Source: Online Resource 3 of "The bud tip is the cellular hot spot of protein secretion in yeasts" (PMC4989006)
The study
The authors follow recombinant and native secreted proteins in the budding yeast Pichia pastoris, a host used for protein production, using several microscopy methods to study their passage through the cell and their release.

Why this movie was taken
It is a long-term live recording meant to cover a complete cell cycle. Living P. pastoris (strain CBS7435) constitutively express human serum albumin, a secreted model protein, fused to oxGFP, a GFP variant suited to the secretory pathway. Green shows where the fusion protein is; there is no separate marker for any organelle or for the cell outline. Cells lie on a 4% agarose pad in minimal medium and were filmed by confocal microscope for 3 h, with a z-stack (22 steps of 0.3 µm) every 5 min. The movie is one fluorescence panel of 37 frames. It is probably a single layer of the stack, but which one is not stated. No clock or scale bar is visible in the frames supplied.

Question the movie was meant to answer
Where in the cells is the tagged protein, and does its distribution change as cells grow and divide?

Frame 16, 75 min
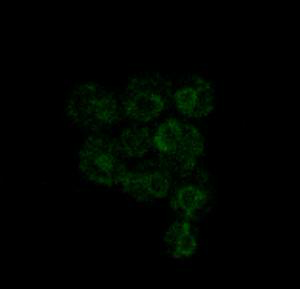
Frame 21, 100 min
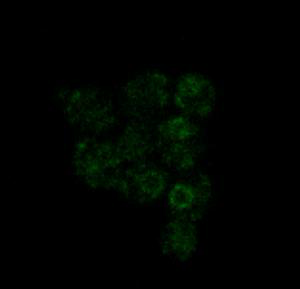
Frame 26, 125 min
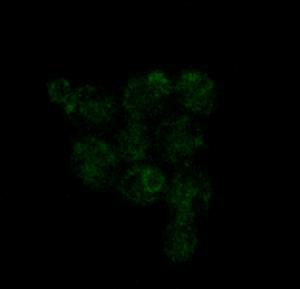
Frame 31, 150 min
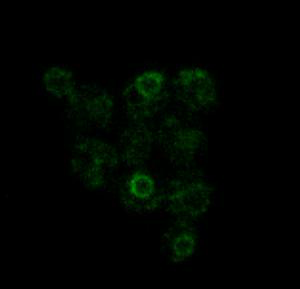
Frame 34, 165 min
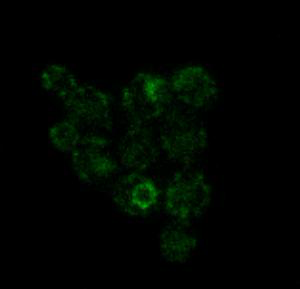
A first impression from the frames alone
Fusion protein concentrates at a future bud site before the bud is seen. Seen: from about 95 to 115 min a dense albumin-oxGFP spot recurs at the outer shoulder of the middle-left cell, strongest at 100-105 min. A bud with a labelled rim enters this plane close to that place at 155 min, and the notes' transmitted-light evidence dates its growth from about 130 min. The spot therefore precedes the reported bud by roughly 15-30 min. Known: budding yeasts polarise secretion before bud emergence, and P. pastoris has discrete ER exit sites beside Golgi stacks. Inference: an ER exit site and Golgi unit, a cortical ER patch or a vesicle cluster may mark the bud site before growth. The notes do not discuss this spot. Focus changes and chance co-location remain possible.

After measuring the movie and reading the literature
Albumin spot near a future yeast bud site
In one of the two yeast cells where it could be checked, a compact spot of a secreted test protein sat at the cell edge for about 15–20 minutes in roughly the direction where a bud later became visible; the other cell did not show this order, and the spot may be an ordinary ER export site.

Three tests this claim needs could not be made: whether spot and bud share a depth (the z-stack is not supplied), what the spot is (no organelle marker), and how often such spots match buds (two cells measurable). The one available repeat, the upper-left cell, went against a consistent lead. The order holds in 1 of 2 cells.

The spot itself is real. At the outer shoulder of the middle-left cell it is weak at 95 min, peaks at 100–105, persists to 115 and is low at 120. Its peak scores are 1.17–1.26, against a single-frame maximum of 0.81 elsewhere on that edge; at 110 and 115 min it falls to 0.70 and 0.79, so only two frames stand above everything. As a four-frame run it is unusual (0.98 against 0.67 elsewhere, p about 0.003). That p concerns persistence, not the match to the bud. The movie is near its dimmest then, so rescaling did not create it.

Online Resource 4 is the matching bright-field movie. The bud first shows as a dark notch at about 120–125 min and is in focus at 155. Its direction, 127–130 degrees at 140–150 min, agrees with the spot's 130–140; two earlier automatic readings were 125 and 108. Published layers 15 and 16 at 105 min show no bud here. The spot thus precedes the visible bud by roughly 15–25 min in the layers available.

Evidence against a pre-bud mark is substantial. The bud starts out of the movie's plane, and layer 15 at 105 min has no equally bright dot at the shoulder. In the upper-left cell the bud sector scored 0.52 against 0.57 on the other free edge at 30–50 min and 0.59 against 0.55 at 55–75, rising to 0.83 against 0.59 only once the bud was visible. Similar cortical signal is common in other cells, although perinuclear ER inflates that rate. Bud size at 155 min would also suit a hidden earlier start, but growth curves could not be aligned.

The simplest identity is a transitional ER site: the paper marks such dots in this movie and shows cargo dots coinciding with Sec13. This is inference. The nearest outside work opened reports cortical ER entering S. cerevisiae buds at emergence. The paper does not mention this spot. What remains is one dot, in one cell, timed and placed near one bud; its cause is untested. The original z-stack from 90 to 130 min would decide.

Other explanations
How the spot relates to the bud (exclusive options):
1. Chance alignment of an ordinary tER site or ER patch (about 45%). For: the paper finds tER sites in almost all cells; similar cortical contrast is common in the other six cells; only 1 of 2 cells shows the order; a match within 10–15 deg has a chance near 0.1 (inference), and the spot was picked after the fact. Against: it is the only run this strong on ML's edge up to 120 min.
2. True pre-bud polarisation of vesicles or ER (about 30%). For: angle and timing; at 105 min neither layer 13 nor published z15 and z16 bright-field panels shows a bud on this shoulder. Against: UL cell bud sector 0.52 against 0.57 on the other free edge at 30–50 min, 0.59 against 0.55 at 55–75, and 0.83 against 0.59 at 80–100, after its bud is visible; isolated UL frames reach 0.73–0.81 at 55, 60 and 70 min but other angles reach 0.77–0.90 in the same frames. The bud starts out of focus, and published z15 fluorescence at 105 min shows no equally bright dot here, so spot and bud may differ in depth.
3. Small bud already present but hidden out of plane (about 20%). For: bud defocused at 125–150 min; at 155 it protrudes as far as the UL bud about 50 min after that bud was first seen, which would date emergence near 105. Against: z15/z16 panels at 105; alignment of the two growth curves gave -5 to +25 min and is not usable.
4. Noise, bleaching or display (about 5%, as an account of the spot): four consecutive frames. Focus may still set when it enters and leaves the layer.

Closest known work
Nearest opened: PMC4989006 (source, opened): tER dots and bud-tip cargo in the same strain and movie. What is left as new is only the timing and direction of one dot relative to one bud. PMC8627559 (opened at keyword passages): S. cerevisiae cortical ER is inherited concomitantly with bud emergence, by 3D time-lapse; same theme, but another organism, an ER marker rather than secreted cargo, and at rather than before emergence. PMC4881018 (opened at passages): C. albicans Sec15-GFP seen by time-lapse only at tips of small buds and at the neck, which does not support a pre-bud exocyst signal there. PMC9671497 (opened by keyword, no match). Abstract only: PMC4063767 (vesicles deliver Cdc42 to polarised growth sites), PMC7876276 (polarity clusters at the incipient bud site). Polarised secretion before emergence is established knowledge. No paper found, in a limited search, on secreted cargo at a P. pastoris bud site before emergence.

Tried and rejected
Noise or display as the source of the spot. Seven-cell cortical base rate: contaminated by perinuclear ER, so not a clean chance estimate. Second pre-bud case in UL: patches at 40–70 min in the bud sector, no stronger than the rest of the free edge. Back-dating ML's bud from UL's protrusion curve: inconsistent. Bottom-right and central buds: buried between cells, mothers not assigned safely; bottom bud already present at 0 min. Angular bright-field minimum for earlier onset: dominated by the neighbouring cell. Not run: the compact-spot filter in all seven cells with perinuclear ER masked, because the call budget was spent.

